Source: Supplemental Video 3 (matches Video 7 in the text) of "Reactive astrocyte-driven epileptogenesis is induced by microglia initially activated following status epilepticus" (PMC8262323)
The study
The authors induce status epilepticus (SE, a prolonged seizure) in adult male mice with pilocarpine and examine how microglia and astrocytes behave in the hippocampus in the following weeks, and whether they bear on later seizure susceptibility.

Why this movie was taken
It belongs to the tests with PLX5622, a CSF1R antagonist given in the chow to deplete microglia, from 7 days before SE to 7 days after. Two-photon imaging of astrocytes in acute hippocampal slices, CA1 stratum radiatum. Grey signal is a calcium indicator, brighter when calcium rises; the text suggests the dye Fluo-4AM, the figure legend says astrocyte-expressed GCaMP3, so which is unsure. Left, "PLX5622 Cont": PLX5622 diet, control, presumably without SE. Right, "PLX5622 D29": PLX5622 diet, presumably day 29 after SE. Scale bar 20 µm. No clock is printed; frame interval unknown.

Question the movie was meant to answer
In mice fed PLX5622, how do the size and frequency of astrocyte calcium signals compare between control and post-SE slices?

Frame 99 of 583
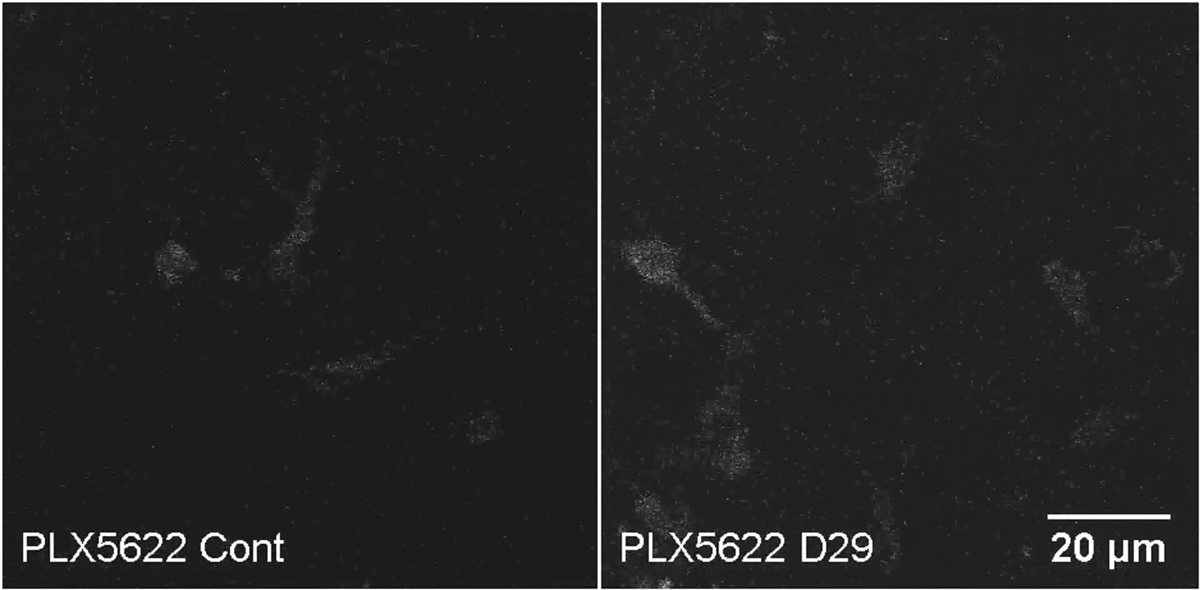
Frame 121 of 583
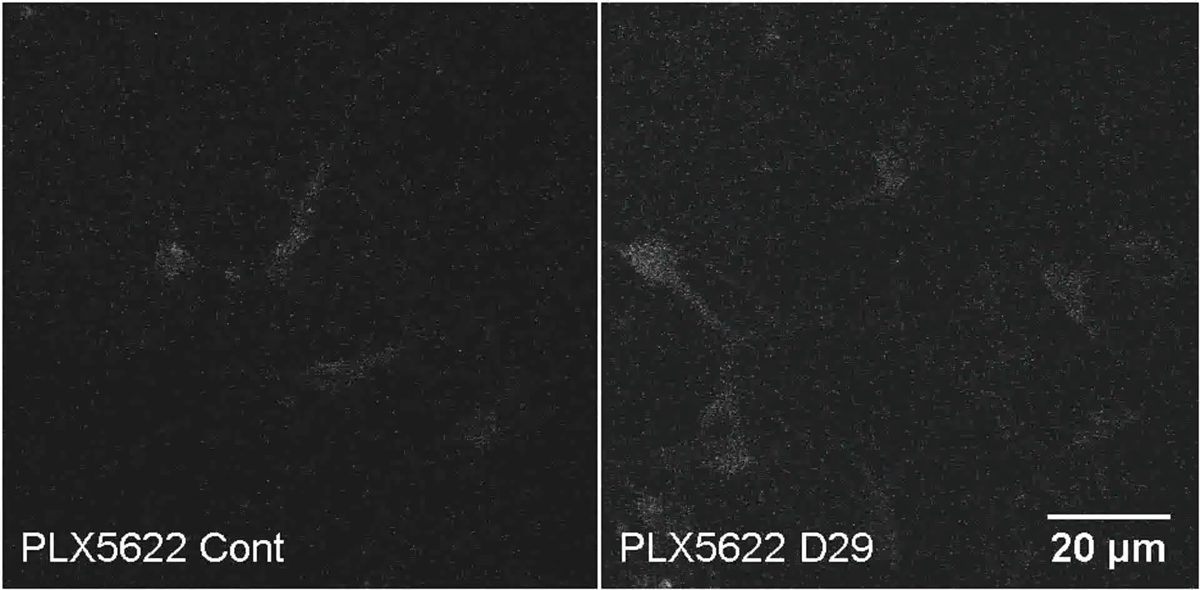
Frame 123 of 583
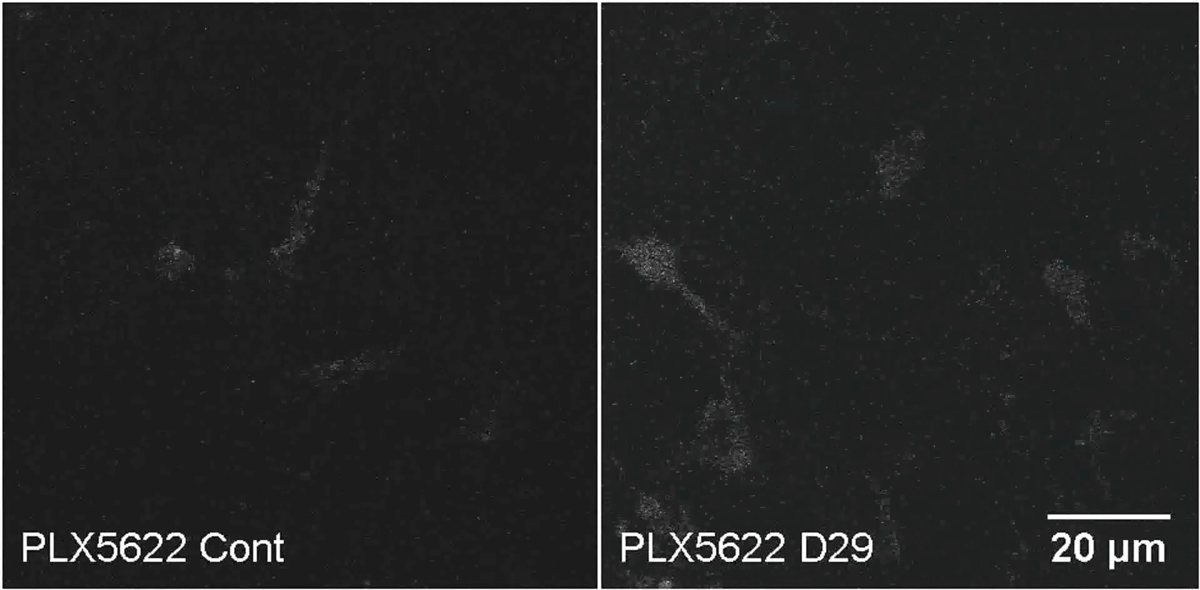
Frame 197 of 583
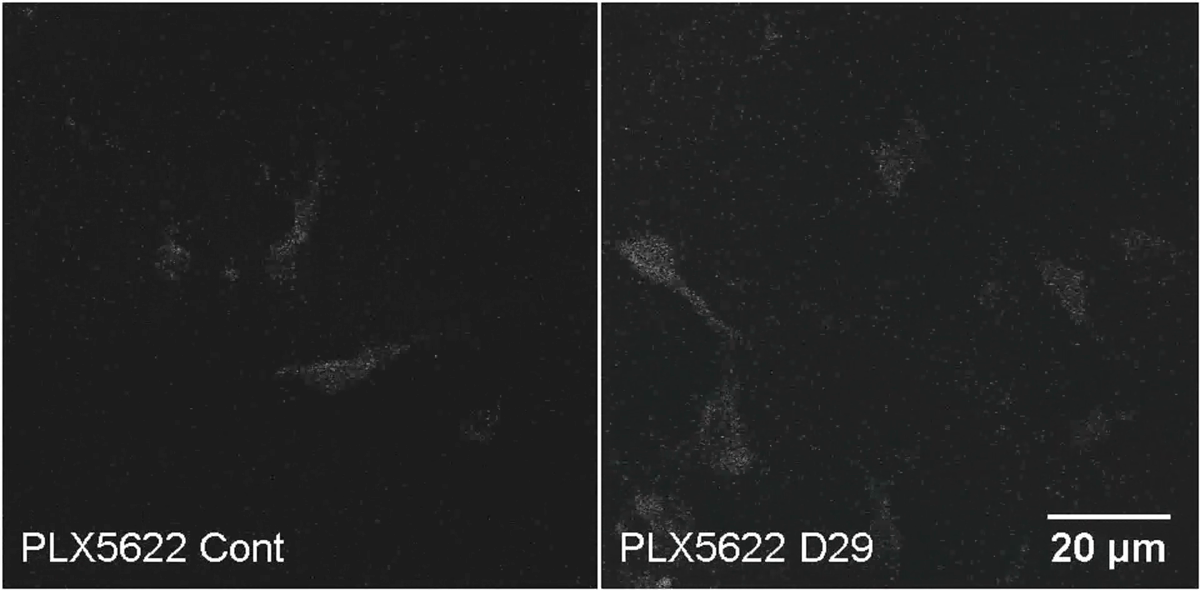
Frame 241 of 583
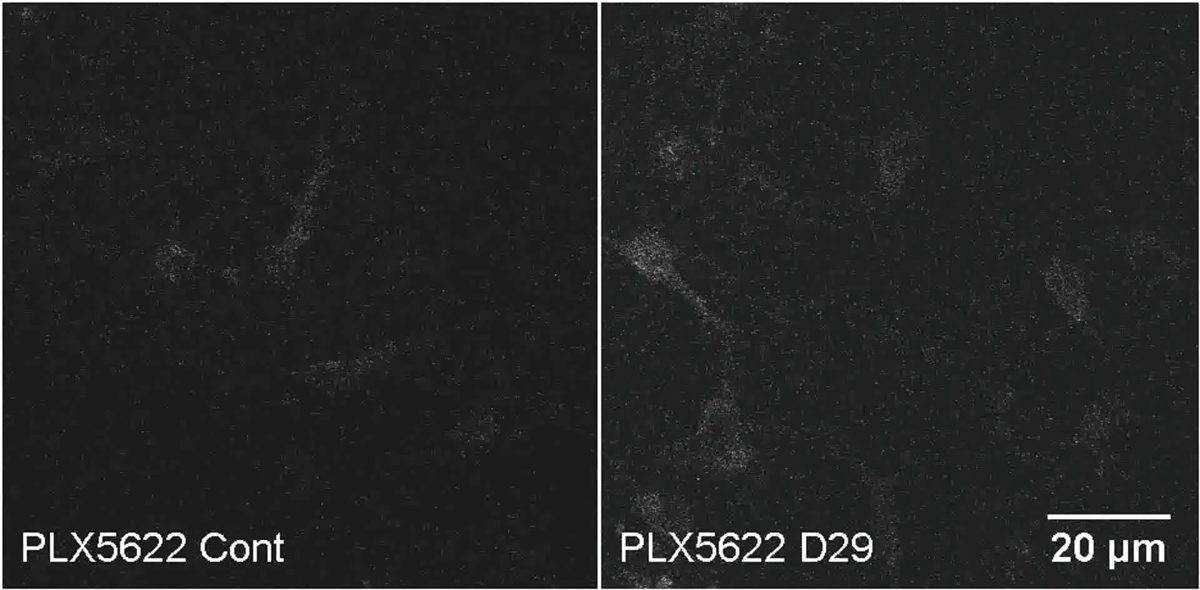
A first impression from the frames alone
The compact astrocyte fires at near-regular intervals of about 65-70 frames, with one beat missing. The noted rises fall at about 100, 167, 300, 363-366, 437, 502 and 572. Successive gaps are roughly 67, 133, 65, 72, 65 and 70, so the long gap is close to two short ones, and the soma is unremarkable at the skipped time (frame 233). Earlier notes treated these as unrelated events. Inference: a slow pacemaker, such as an IP3 or store-refilling cycle or rhythmic local input, that sometimes fails to reach threshold. This also weakens the 'about 1% by chance' argument for coupling to the neighbour. The neighbour's two transients are about 147 frames apart, near two such cycles, so the second coincidence would partly follow from the first. Seven events are few, the first rise is broad, and the contact-sheet spacing happens to fall close to several peaks, which could bias attention.

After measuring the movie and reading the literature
One control astrocyte flashes at near-even intervals
One astrocyte in a control brain slice brightens seven times, with five of six gaps close to 67 frames and one about double, but a clock with a missed beat is not shown, because the result depends on how the first flash is dated and fails in a blind survey of all cells.

What failed or could not be run comes first. The blind census of the six movies gave this soma p=0.09, and 3 of 65 regions with at least four peaks fell below 0.05, about what chance gives. A longer recording, a known frame interval and drug tests on this cell do not exist in the files. So the pacemaker reading is undecided.

The observation itself holds, in one cell. A compact astrocyte soma in the control slice, with its upward process, brightens at 101, 167, 301, 366, 442, 504 and 572. Five of six gaps are 62-76 frames, varying by 7%, and one is 134, almost exactly double. Nothing is detected at the skipped time, where an added rise of dF/F 0.2 would have shown. Keyframes recur at 120 frames and the neighbours fire at other times, so neither encoding nor a field-wide cycle accounts for it.

Even gaps alone do not mean a clock: a cell with a long recovery gives them too. Only the doubled gap separates a clock from a longer wait, and there is one such gap. Against random series with a 60-frame dead time, p is 0.004, 0.02 or 0.16 as the first, 36-frame event is dated at its first peak, middle or second peak. A clock fitted to the last five events predicts 165 and 97, where events occur, and 29, where there is only a small bump. The trace is also raised in frames 1-11, off the beat; counting that gives p 0.05-0.35.

The method does recover a real oscillator. In 1 of 5 other movies (s254, AIN-76A day 34) a soma fires eight times with mean gap 74 frames and variation 4%; a process near it follows. That slice is post-SE on control diet, so it shows that regular astrocytes occur in this preparation, not that the control cell is one. None of seven post-TTX regions was periodic.

The paper very probably plots this soma in Fig 5G, left, fourth trace, but the passages read use only amplitude, duration and rate. If that trace is a 10-minute record, the gap is about 67 s; this is inference. The nearest work opened, PMC2917103, already describes astrocyte spiking with a recovery time and some regular cells. The first reader's caution about coupling stands only in part: if the soma is near-periodic, two coincidences with a neighbour firing 147 frames apart are not independent.

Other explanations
1) A clock that keeps phase through one missed beat, about 18%. For: first event dated at 101, phase concentration 0.979, reached by 0.4% of random series with a 60-frame dead time; last-five fit predicts 165 and 97. Against: p is 0.02 with the plateau middle and 0.16 with sub-peak 118; adding the frame-1 rise gives p 0.05-0.35; in the blind census this soma scores p=0.09; the phase argument rests on one long gap of six.
2) Chance regularity picked out after the fact, about 19%. For: 3 of 65 census regions reach p<0.05, about 3 expected. Against: the five short gaps are tight (CV 0.07). Two of those 3 regions are the s254 soma and a nearby process, probably one cell, and are far stronger than chance; the census includes noisy and split regions.
3) Rhythmic instrument or bath cycle, about 2%. For: weak bg2 power near 67-74 frames. Against: the neighbour (356, 503) and the lower cell (8, 105, 195, 300, 457) do not follow it.
4) Contact-sheet bias or compression, about 1%. Against: every-frame detection finds the events; keyframes are 120 frames apart.

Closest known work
Nearest: PMC2917103 (opened, passages): spontaneous spiking in cultured astrocytes, random gaps plus about 20 s recovery, some cells regular. Same kind of signal; differs in being culture and modelling. PMC8262323 (source, opened): very probably this cell's trace, timing not analysed. PMC4539483 (opened, passages): astrocytes show random, rhythmic and bursting profiles; culture and cortical slice. PMC5648524 (opened, passages): a rhythmic subgroup of brainstem astrocytes. PMC3893197 (opened, passages): slow TTX-resistant, IP3-receptor and mGluR5 dependent oscillations in striatal astrocytes. PMC6277884 (opened, passages): hippocampal transients in kindled rats, rate and duration. Thalamic pacemaker astrocytes (Parri and Crunelli) are a recalled lead; searched, not opened. Left as new: only the possible phase-keeping missed beat in one adult CA1 astrocyte, not established.

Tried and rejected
Contact-sheet bias: rejected by every-frame detection. Field-wide cycle: not followed by other cells. Keyframe artefact: step is 120 frames. Hidden event at 233: none above about 0.06 in frames 215-255. Blind census as support for this soma: failed, p=0.09. Shift measurement in the D34 panel returned zero throughout and is uninformative. A check returned nothing and was rerun as a check. My first draft named the wrong file for the D34 panel; it is s254. Could not be run: longer recording, TTX or SERCA block on this cell, known frame interval.

